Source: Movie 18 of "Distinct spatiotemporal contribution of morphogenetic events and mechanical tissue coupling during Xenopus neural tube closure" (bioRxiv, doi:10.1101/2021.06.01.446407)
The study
The authors film living Xenopus laevis embryos at neurula stages, track single cells, and use morpholinos and light-triggered release of caged ATP to study cell behaviour in the neural plate and in the surface ectoderm, the epithelium next to it.

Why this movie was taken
It is the first of two examples of the anterior/ventral surface ectoderm, which the paper places beneath the forebrain region, filmed during the later part of neural tube closure. No treatment is stated for this embryo. It is a single panel of live confocal imaging, shown in grey with apparently inverted contrast (darker = more signal). Cell outlines are visible, but the marker is not named for this movie; membrane-targeted fluorescent protein is used elsewhere in the paper. The stated interval is 20 s, so 188 frames would cover about 62 min if each is one time point. No clock or scale bar is visible in the frames checked, and orientation is not stated.

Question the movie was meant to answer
What do anterior/ventral surface ectoderm cells do during the later part of neural tube closure, in position, direction of movement and shape, if anything changes?

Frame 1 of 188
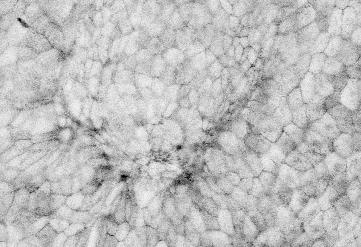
The tissue here is the anterior/ventral surface ectoderm of a Xenopus neurula, an epithelium continuous with the neural plate at its border. From other work, neural plate cells shrink their apical surfaces with actomyosin and intercalate, bending the plate and drawing its folds together, while the surface ectoderm spreads to cover the closing tube. Because junctions transmit force between the tissues, ectoderm cells could be stretched passively by the plate, crawl or rearrange actively, or stay put and resist the pull. Following their position, direction and shape late in closure should help separate these options, though movement alone cannot show where the force originates.

At the start the epithelium is a continuous sheet but not uniform. On one side, cells are broad, rounded polygons with no strong common axis, suggesting little directional strain there. On the other, narrow, elongated cells fan toward irregular foci of dense signal, as expected if tissue were being drawn toward them. These foci lie along a roughly V-shaped band, probably where membranes crowd together in small apices or a fold; more marker per membrane is also possible. Whether this band is the neural fold margin is uncertain without stated orientation, and one frame cannot reveal movement.

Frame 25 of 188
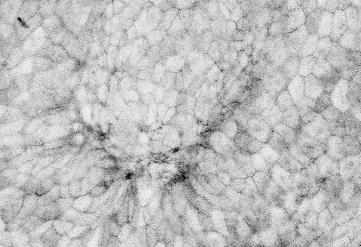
The two flanks of the epithelium converge on the midline of the V, as expected if the band marks the closing neural folds. Over about 8 minutes, the upper fan-side cells, the ring-like cell at the edge of the fan and its neighbours move inward, while the broad cells on the opposite flank come the other way, roughly two thirds as far. These opposing movements rule out simple stage drift. The gap between the two dense foci at the tip narrows by roughly an eighth.

The small-celled territory inside the V is probably still-exposed neural plate, which would make the V the plate–ectoderm border. Its upper cells and the upper fan-side sheet also slide lengthwise toward the tip by about half a cell diameter, whereas the tip and the ectoderm beyond it hardly move lengthwise. Tissue behind the tip is therefore being shortened along its length, although a tilt of the embryo could contribute. The radial cells beyond the tip begin to be squeezed narrower.

The fan side moves fastest in the first 2–3 minutes, then drops to about a third of that speed before partly recovering. Flank cells largely keep their neighbours and shapes, so they seem to travel as a coherent sheet. Fold convergence, probably driven by apical constriction in the plate, could pull them along, but active ectoderm movement remains possible.

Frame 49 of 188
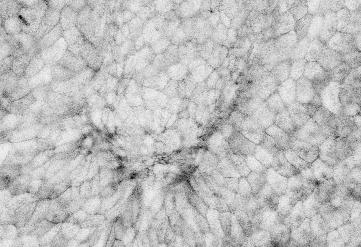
The lateral flanks keep converging over these 8 minutes, and the presumed plate again slides toward its tip while the ectoderm beyond hardly moves. Surface cells high on the fan-side flank travel inward and obliquely toward the tip, about twice as far as the ring-like cell nearer the tip, and the broad cells opposite shift inward as well. The plate narrows by roughly an eighth between its upper arms and somewhat less near the tip, and the opposite arm becomes a thinner, steeper line. Near the tip the plate also shortens lengthwise by roughly a tenth. Shrinkage in both directions there fits apical constriction, although a tilting surface would look similar; higher up, the plate mainly loses width.

The two tip foci drift slightly the same way and close only a little. Radial cells beyond the tip show no clear advance onto the plate, but they are now narrower than at the start, and those on the fan side somewhat longer. On the opposite flank, some ectoderm cells beside the border that began as compact polygons have become oblong, pointing toward the tip.

The shapes suggest the ectoderm is being drawn out toward the closing plate while its more distant part follows slowly. They fit a pull, but do not show that tension is present or whether the flanks also push.

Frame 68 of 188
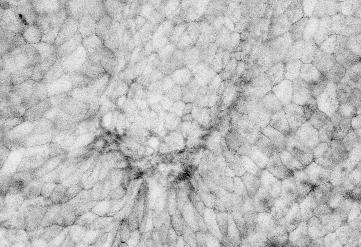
The lateral surface ectoderm keeps closing in over about 6 minutes, but unequally: fan-side cells travel roughly three to four times as far inward as the broad cells opposite. The fan-side cells also slide obliquely toward the tip beside the same neighbours, which suits a sheet carried along rather than one rearranging. Cells far out travel more than twice as far as the tip focus, so the sheet is already compacting as it nears the tip.

Convergence is clearer at the tip, where the fan-side focus approaches its nearly stationary partner and closes the gap by roughly a tenth. The nearby ring-like cell's clear centre shrinks gradually into dense signal, probably through apical constriction or burial in the fold, which this view cannot separate.

Inside the U, the presumed plate nearest the tip shrinks by about 7% in both width and length, consistent with continuing constriction, although a focal shift or tilt could contribute. Ectoderm beyond the tip still does not advance onto it. Its radial cells crowd together sideways beneath the converging foci and become narrower and slightly longer while staying largely in place, as a stretched sheet might.

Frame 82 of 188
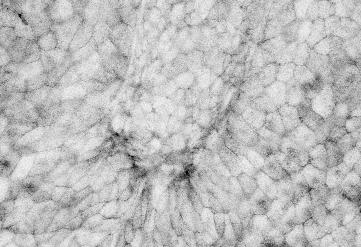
The fan-side ectoderm keeps sliding inward and slightly toward the tip over about 5 minutes, moving as one sheet whose cells keep their neighbours. High on the flank, cells far from the border travel about as far as those near it. Lower down the sheet piles up: its outer cells move roughly twice as far as the focus at the tip, with the long cells between them intermediate. Tissue farther out is therefore not being stretched behind the tip; it must follow freely, drawn by the faster upper border, moving actively, or pushed.

The upper flank opposite moves inward less than half as far, so the presumed plate narrows by roughly a tenth, mostly from the fan side. Along both upper arms, the border now resolves into thin, straight profiles parallel to the midline. Margin cells are probably lengthening along the fold, although a steepening fold viewed edge-on would look similar.

The tip foci close their gap by a similar tenth. The radial ectoderm beyond them is pinched narrower and shifts sideways, but hardly moves lengthwise. This keeps the contrast between mobile lateral ectoderm and slow anterior ectoderm, consistent with tethering but not proof of resistance.

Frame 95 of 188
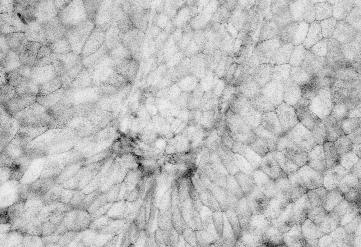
The lateral ectoderm keeps delivering tissue toward the midline over about 4 minutes, while the anterior ectoderm still does not move lengthwise onto the plate. Fan-side cells slide inward steadily, those high on the flank also toward the tip, keeping recognisable shapes and neighbours. Cells well out on this flank again travel about twice as far as the tip focus. A sheet dragged only by that focus should lag behind it, so these cells are probably drawn by the faster upper border or are pushing or crawling themselves; displacement cannot decide which.

The opposite flank shifts only a little, so the presumed plate continues to narrow asymmetrically, by a bit under a tenth. The tip foci keep approaching at a similar rate, mainly because the fan-side focus moves. Signal between them becomes more punctate and distinct, perhaps from crowding of small apices, though a focal shift could contribute.

The gradual change in cell shape is now obvious. The central cell beyond the tip, a broad wedge at the start, is little more than half its original width and somewhat longer, and opposite-flank cells beside the border, once compact, are clearly oblong and point toward the tip. Cells well away from the border stay polygonal. Such graded elongation toward the plate suits tissue stretched by closure, although active shape change is not excluded.

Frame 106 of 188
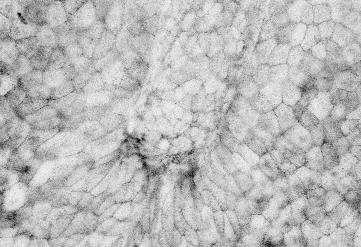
The fan-side ectoderm keeps feeding inward over these roughly 4 minutes, at a steady pace, while the opposite flank moves only slightly. Cells far out on the fan side again travel up to twice as far as the focus at the tip, so the sheet continues to compact behind it, without obvious neighbour exchange. The fan-side upper border moves nearly as far as they do. That keeps a pull from this border plausible, although active ectoderm movement would look the same.

The presumed plate narrows by slightly under a tenth more across its upper part, again mainly from the fan side. Its cells keep distinct outlines and do not all shrink visibly, so the narrowing probably also involves rearrangement or tissue turning into the fold, neither of which can be followed here. Nearer the tip, the plate again shortens lengthwise as well as in width.

At the tip the foci close by a similar fraction, and the dense signal between them looks more continuous, probably as small apices crowd along the anterior margin. Radial cells beyond it are squeezed sideways and carried a little toward the opposite side but do not advance lengthwise, so the anterior ectoderm still behaves as slow, tethered tissue.

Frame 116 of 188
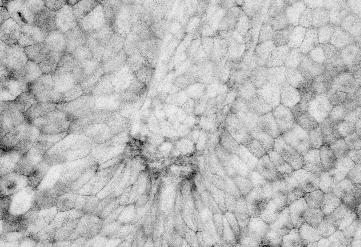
The fan-side ectoderm is still flowing inward and still bunching up behind the tip. Over about 3 minutes, its outermost cells travel at least twice as far as the dense tip focus, with cells in between moving an intermediate distance. That gradient slightly compacts the fan along its length, although individual cells keep recognisable shapes and neighbours and no single cell clearly shortens. Pull from the tip focus alone should stretch this tissue, so the outer cells are probably pushed from behind, moving actively or carried by the upper border. More cells enter the field at the outer edge, including one with a dense centre, so the flow extends beyond the view.

The opposite flank barely moves inward. The whole field, anterior cells included, shifts slightly in the tip-to-anterior direction, so the plate's apparent move toward the anterior margin is mostly drift this time. The fan-side focus edges toward its nearly stationary partner, while the radial anterior cells stay narrow and do not advance onto the plate, still compatible with anchorage.

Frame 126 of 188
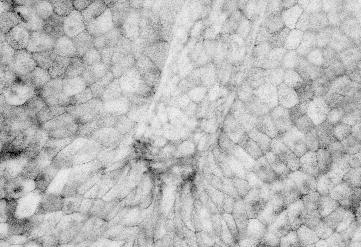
The fan-side ectoderm keeps flowing inward over about 3 minutes and keeps compacting toward the tip. Its outer half travels as a block, with marked junctions well out on the flank holding their spacing. From the long fan cells inward, however, movement falls off, and the outer cells travel roughly twice as far as the tip focus. The compaction is therefore concentrated in the stretch nearest the fold, where tissue tilting into the fold could exaggerate it. Cells keep their neighbours. With the upper border moving nearly as fast as the outer cells, traction from that border, a push from farther out and active migration all remain possible.

The presumed plate narrows by roughly another tenth, mainly because the fan-side border advances; ectoderm on the opposite flank moves inward only slightly. The fan-side focus closes a slightly smaller fraction of the gap to its almost stationary partner. Signal between the foci becomes fainter, perhaps because the anterior margin is sinking into a fold, although a focal shift could explain it. Radial cells beyond remain long and do not advance, so the anterior ectoderm lags as the lateral sheet converges.

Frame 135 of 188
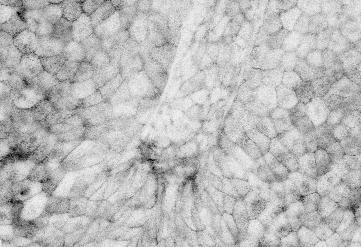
The fan-side ectoderm keeps flowing inward over about 3 minutes, and its speed is graded by distance from the anterior end. Cells high on the flank, including the outer one with a dense centre, move about as far as the upper border and slightly toward the tip. Elongated cells lower in the fan travel slightly less, and the tip focus only about half as far. High up, the sheet keeps pace with its border; beside the tip it runs into slower tissue and compacts. Neighbours are kept. The close matching along the upper border suggests tight mechanical coupling, but does not show whether border or sheet leads.

The presumed plate narrows by roughly another tenth across its upper part, almost wholly from the fan side. Its central cells shift less than that border, as expected if the plate is compressed between a moving and a nearly still edge.

The fan-side focus closes a somewhat smaller fraction of the gap to its stationary partner. Radial anterior cells stay long, shift sideways and do not advance, so lateral mobility fades into anterior anchorage.

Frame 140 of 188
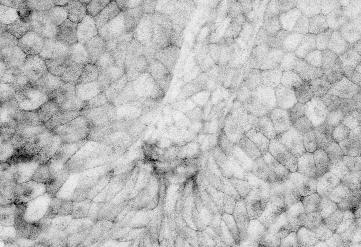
The fan-side ectoderm keeps sliding toward the midline as a coherent sheet over this shorter interval of under 2 minutes. It advances in small, regular steps with no visible pause or recoil, as expected of sustained rather than pulsed forcing at this time resolution. Outer and intermediate cells high on the flank travel about as far as the upper border, the lower fan cells slightly less, and the tip focus about half to two thirds as far, so the slow build-up of tissue beside the tip goes on. The long cells in the fan keep their neighbours.

The outer cell's dense centre follows this flow but fades steadily. Its apical region may be changing, although a slight focal shift is at least as likely.

The opposite flank creeps inward only slightly, so the presumed plate is still narrowing mostly from the fan side. At the tip, the gap closes a little further, while the radial anterior cells remain long and move sideways by less than half the distance of the lateral sheet, preserving the contrast between mobile lateral and slow anterior ectoderm.

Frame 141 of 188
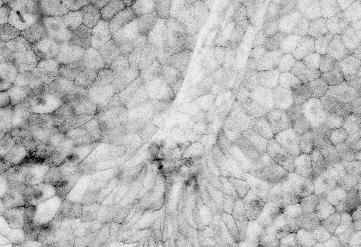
The system now looks several minutes further into closure, although only one frame has passed. Fan-side ectoderm is displaced inward by roughly 16 times its usual step, yet its long cells keep their shape, order and neighbours. A sudden tissue snap should distort cells, so an acquisition pause of roughly 5 minutes with refocusing is the likelier explanation, and no speed should be read from this interval.

What accumulated matches the earlier pattern. Upper fan-side cells shift about two to three times as far as the tip focus, while the opposite flank moves slightly the other way, which rules out simple stage drift. The presumed plate is roughly a fifth narrower across its upper part, and the gap between the foci shrinks by about an eighth. Both upper borders now appear as smooth, pale bands, probably steeper folds, though the new focus could contribute. Beneath the foci, radial anterior cells are squeezed sideways a little more but do not advance onto the plate, still behaving as tethered tissue.

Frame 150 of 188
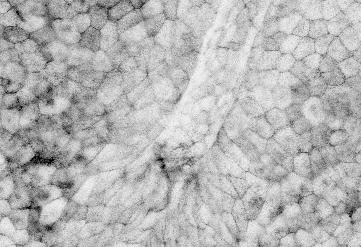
The fan-side ectoderm resumes its ordinary small, steady inward steps over about 3 minutes, without recoil, which supports an acquisition gap before frame 141 rather than a tissue snap. The sheet goes on bunching behind the tip: outer cells, including the one with a dense centre, travel at least twice as far as the dense focus there, and long fan cells move nearly as far as the outer ones. The stretch between the outer cells and the tip shortens by a few per cent, mostly close to the tip, while cells keep their neighbours.

Pull from the tip alone should stretch this tissue. The outer cells are therefore probably drawn by the upper border, which moves nearly as far, pushed from farther out, or actively moving.

The lengthwise slide of plate and flank toward the tip, steady before the gap, has largely faded, so movement is now almost purely toward the midline. The presumed plate narrows by roughly a tenth across its upper part, while the opposite flank is essentially still. The gap between the tip foci closes slightly, and radial anterior cells stay long without advancing, still consistent with anchorage.

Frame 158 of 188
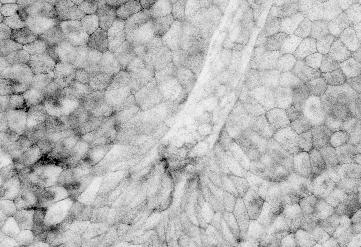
The fan-side ectoderm keeps sliding inward as one sheet over about 3 minutes, in small steps without recoil. Cells high on the flank move about twice as far as the dense tip focus, keeping pace with the upper border. The long fan cells level with the tip travel nearly as far as those outside them but well over half as far again as the focus, so tissue still compacts just behind the tip. Neighbours are kept. Speed also follows position along the closing margin, as expected if the ectoderm is coupled to its own stretch of border.

The presumed plate loses roughly another tenth of its upper width. The opposite flank no longer moves inward and begins to shift slightly in the same direction as the fan side. The tip foci close slightly. Beneath them, the curved fan-side boundary moves toward the midline and crowds the radial anterior cells sideways, so the central one is now a narrow strip, longer than at the start. They deform under convergence without advancing onto the plate, consistent with stretching of a tethered tissue, although tension itself remains unmeasured.

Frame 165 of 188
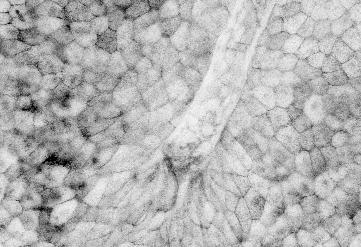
The fan-side ectoderm keeps flowing inward in steady steps over about 2 minutes, and its outer part again catches up with the tissue ahead. The outer cells, including the one with a dense centre, travel up to about twice as far as the tip focus. Long fan cells move an intermediate distance, and the upper border seems to advance slightly less than the outer cells. Such mild compaction points to a push from farther out or active movement in addition to any border pull, although tissue tilting into the fold would look similar. It remains spread across the sheet, without obvious neighbour exchange.

One outer junction and its dense vertex grow sharper and look straighter, perhaps through local tension, although a focal shift would do the same.

The opposite flank now shifts slightly in the same direction as the fan side. The tip and the radial anterior cells move the same way by a greater distance, so the opposite flank and the midline still draw together. The common shift may be drift of the embryo, or the advancing side may be displacing everything ahead of it. The presumed plate loses roughly another tenth of its width, and the radial anterior cells stay long without advancing onto it.

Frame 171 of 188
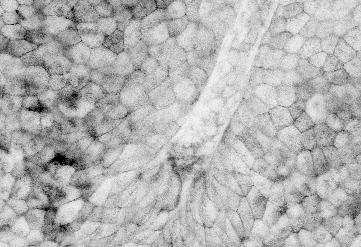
The fan-side ectoderm is still flowing toward the midline over about 2 minutes, in even steps without recoil, and its speed still depends on position along the closing margin. Cells high on the flank travel farthest and keep pace with the border ahead of them. Lower cells, including the elongated ones beside the tip, move slightly less, but still clearly farther than the tip focus, which covers little more than half their distance. Compaction therefore continues just behind the tip and is weak higher up. Cells keep their neighbours, so a push or active movement remains possible alongside border traction.

The opposite flank again shifts the same way as the fan side, by similar amounts near and far from the border. That uniformity favours slow drift of the embryo over a local push from the advancing side. The radial anterior cells go farther than the opposite flank, those nearest the fan side most, so they are being carried sideways beyond any such drift.

The fan-side focus closes a little more of the gap, the presumed plate narrows further, and radial anterior cells stay long without advancing onto it. The outer junction I noted as sharpening has softened again, so its earlier change was probably focal.

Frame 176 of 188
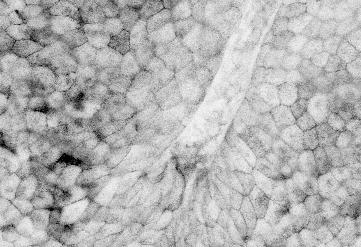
The fan-side ectoderm is still being carried toward the midline as a coherent sheet, with even steps and no recoil over under 2 minutes. Its outer cells, including those around the dense deposits, keep pace with the upper border and travel up to about twice as far as the tip focus. Long fan cells keep up with them and keep their neighbours, so compaction is again confined to the region behind the tip, where border pull alone would predict stretching.

The opposite flank shifts the same way again, by roughly a third of the fan-side travel. Slow drift remains the main explanation, but the opposite upper border moves slightly more than the cells behind it, so some push from the advancing side cannot be excluded. The radial anterior cells move sideways farther than that flank, by about half to two thirds of the fan-side travel below the tip, so the anterior array is still being gathered toward the opposite flank.

The presumed plate therefore narrows by a little under a tenth, and the tip gap closes slightly. Radial anterior cells stay long, making no advance onto the plate.

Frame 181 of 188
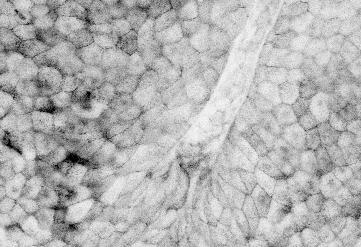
The fan-side ectoderm keeps flowing toward the midline over under 2 minutes, in even steps without recoil, and the anterior ectoderm still does not follow it lengthwise. Cells high on the flank travel farthest, about as far as the upper border and up to about twice as far as the tip focus. The outer cells around the dense deposits and the long fan cells move slightly less, keeping their neighbours. This again suits a sheet coupled level by level to its border, with mild compaction behind the tip.

The opposite flank shifts the same way by roughly a third of the upper fan-side travel. Because this includes cells far from the border, slow drift still explains it best. The radial anterior cells go about half as far as the upper fan side, more than drift alone would give, as expected of tissue squeezed sideways by the advancing sheet.

The presumed plate narrows by up to about a tenth across its upper part, while the tip gap closes by only about half that fraction. Closure is thus progressing faster along the upper margin than at the anterior end, where the long radial cells are still consistent with anchorage.

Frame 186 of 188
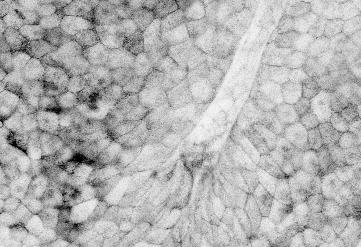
The fan-side ectoderm keeps carrying tissue toward the midline over under 2 minutes, and the flow shows no sign of stopping as the recording nears its end. Its cells, including those around the dense deposits, advance in even steps without recoil. The uppermost keep pace with the upper border and travel up to about twice as far as the tissue at the tip, while the long fan cells move slightly less. Each keeps its neighbours, so compaction stays slight and close to the tip, fitting a push or active movement alongside border pull.

Well behind the opposite border, cells shift the same way by somewhat over a third of that travel, consistent with the slow drift continuing. The presumed plate still narrows, by up to about a tenth, almost wholly from the fan side, and the tip gap closes only marginally. The radial anterior cells are carried sideways farther than the opposite flank, but do not advance lengthwise onto the plate. The central one is now a thin strip, so anterior ectoderm is being pinched and drawn out rather than transported.

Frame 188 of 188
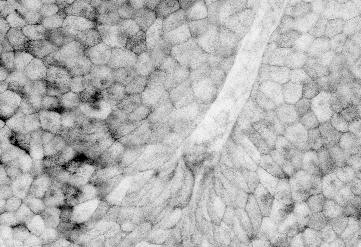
The fan-side ectoderm takes one more small step toward the midline over these 40 seconds, so the movie ends with convergence still under way and the presumed plate not yet covered. Cells behind the upper border move about as far as that border, the outer cells around the dense deposits slightly less, and the tip tissue least. The opposite flank is nearly still, and the radial anterior cells keep their length and place.

Across the recording, lateral ectoderm travels inward with its neighbours largely intact, fastest alongside the upper margin, and compacts as it nears the tip. Ectoderm beyond the tip does not advance bodily onto the plate, but it changes shape: it is squeezed to roughly half its width, and its central cell goes from a broad wedge to a strip about a quarter as wide and half again as long. Opposite-flank cells beside the border also lengthen toward the tip, while those farther out stay polygonal. That suits a connected epithelium drawn toward the closing plate while its anterior part moves slowly. Whether the lateral sheet is passively pulled or also pushes, and whether the anterior cells carry tension, would need mechanical tests such as junction cutting or blocking plate constriction.

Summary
The surface ectoderm is one sheet joined to the closing neural plate, so movement at their border can be transmitted through it. Times assume 20 s per frame and exclude a probable acquisition gap of about 5 min before frame 141.

At the start, the presumed plate lies open between V-shaped borders. Up to about 31 min (frame 95), both ectoderm flanks converge, increasingly from the fan side, the V becomes a U, and plate and fan-side sheet also slide lengthwise toward the tip. From 31 to 46 min (frame 140), fan-side cells slide inward steadily, keeping most neighbours. After the gap, the lengthwise slide fades, and the plate is a narrow groove that keeps narrowing to 62 min (frame 188), still uncovered. Its upper part and the gap at the tip both end at roughly a quarter to a third of their starting width, or less.

Near the tip, the plate shrinks in both width and length before the gap, as constriction would predict; forces were not measured.

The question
The movie answers partly. Lateral ectoderm beside the anterior end moves toward the midline, fastest alongside the upper border. Ectoderm directly beyond the tip shifts sideways but little lengthwise, and it elongates toward the plate. The array there narrows by almost half; its central cell goes from a broad wedge to a thin strip half again as long. Opposite-flank cells beside the border turn from compact to oblong, pointing at the tip, mostly by frame 95. Cells farther out stay polygonal.

My step-by-step notes called the anterior cells anchored; "slow-moving and stretched" is safer. The paper's second example of this region also converges on a slowly moving tip, with a clearer radial array by its end. Passive stretching fits, but an active alternative exists: at mouse spinal closure points, surface ectoderm cells shorten junctions to form a semi-rosette (PMC7008250). Tilt, the gap and unstated orientation limit this.

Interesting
1. Outer fan-side cells travel about twice as far as the tip tissue in most intervals, compacting the lower sheet by roughly a quarter by frame 140. Pull from the tip alone should stretch it. Cells may be drawn by the upper border, pushed, or crawling; in Xenopus, migrating deep ectoderm cells are thought to pull the superficial layer medially (PMC5106510). Tissue tilting into the fold may exaggerate it. High confidence in the gradient, low in its cause. Test: laser-cut ectoderm ahead of and behind these cells, block plate constriction, and stall deep-cell migration.

2. Convergence looks increasingly one-sided, and late on the opposite flank drifts the same way as the fan side. The anterior cells move that way farther still, so relative to them both flanks close throughout, with the fan side leading roughly 1.5- to 2.5-fold. This could reflect unequal forces or a tilted or turning embryo. High confidence in the asymmetry, low in a biological cause. Test: track both flanks in 3D in several embryos, with the midline marked.

3. Dense deposits mark scattered fan-side ectoderm cells as they flow in (frames 140–188). They could be specialised epidermal cells, such as the ionocytes, multiciliated or secretory cells of this epithelium (PMC5483018), or focal and labelling differences. Low confidence. Test: z-stacks with cell-type markers and mosaic labelling of the deep layer.

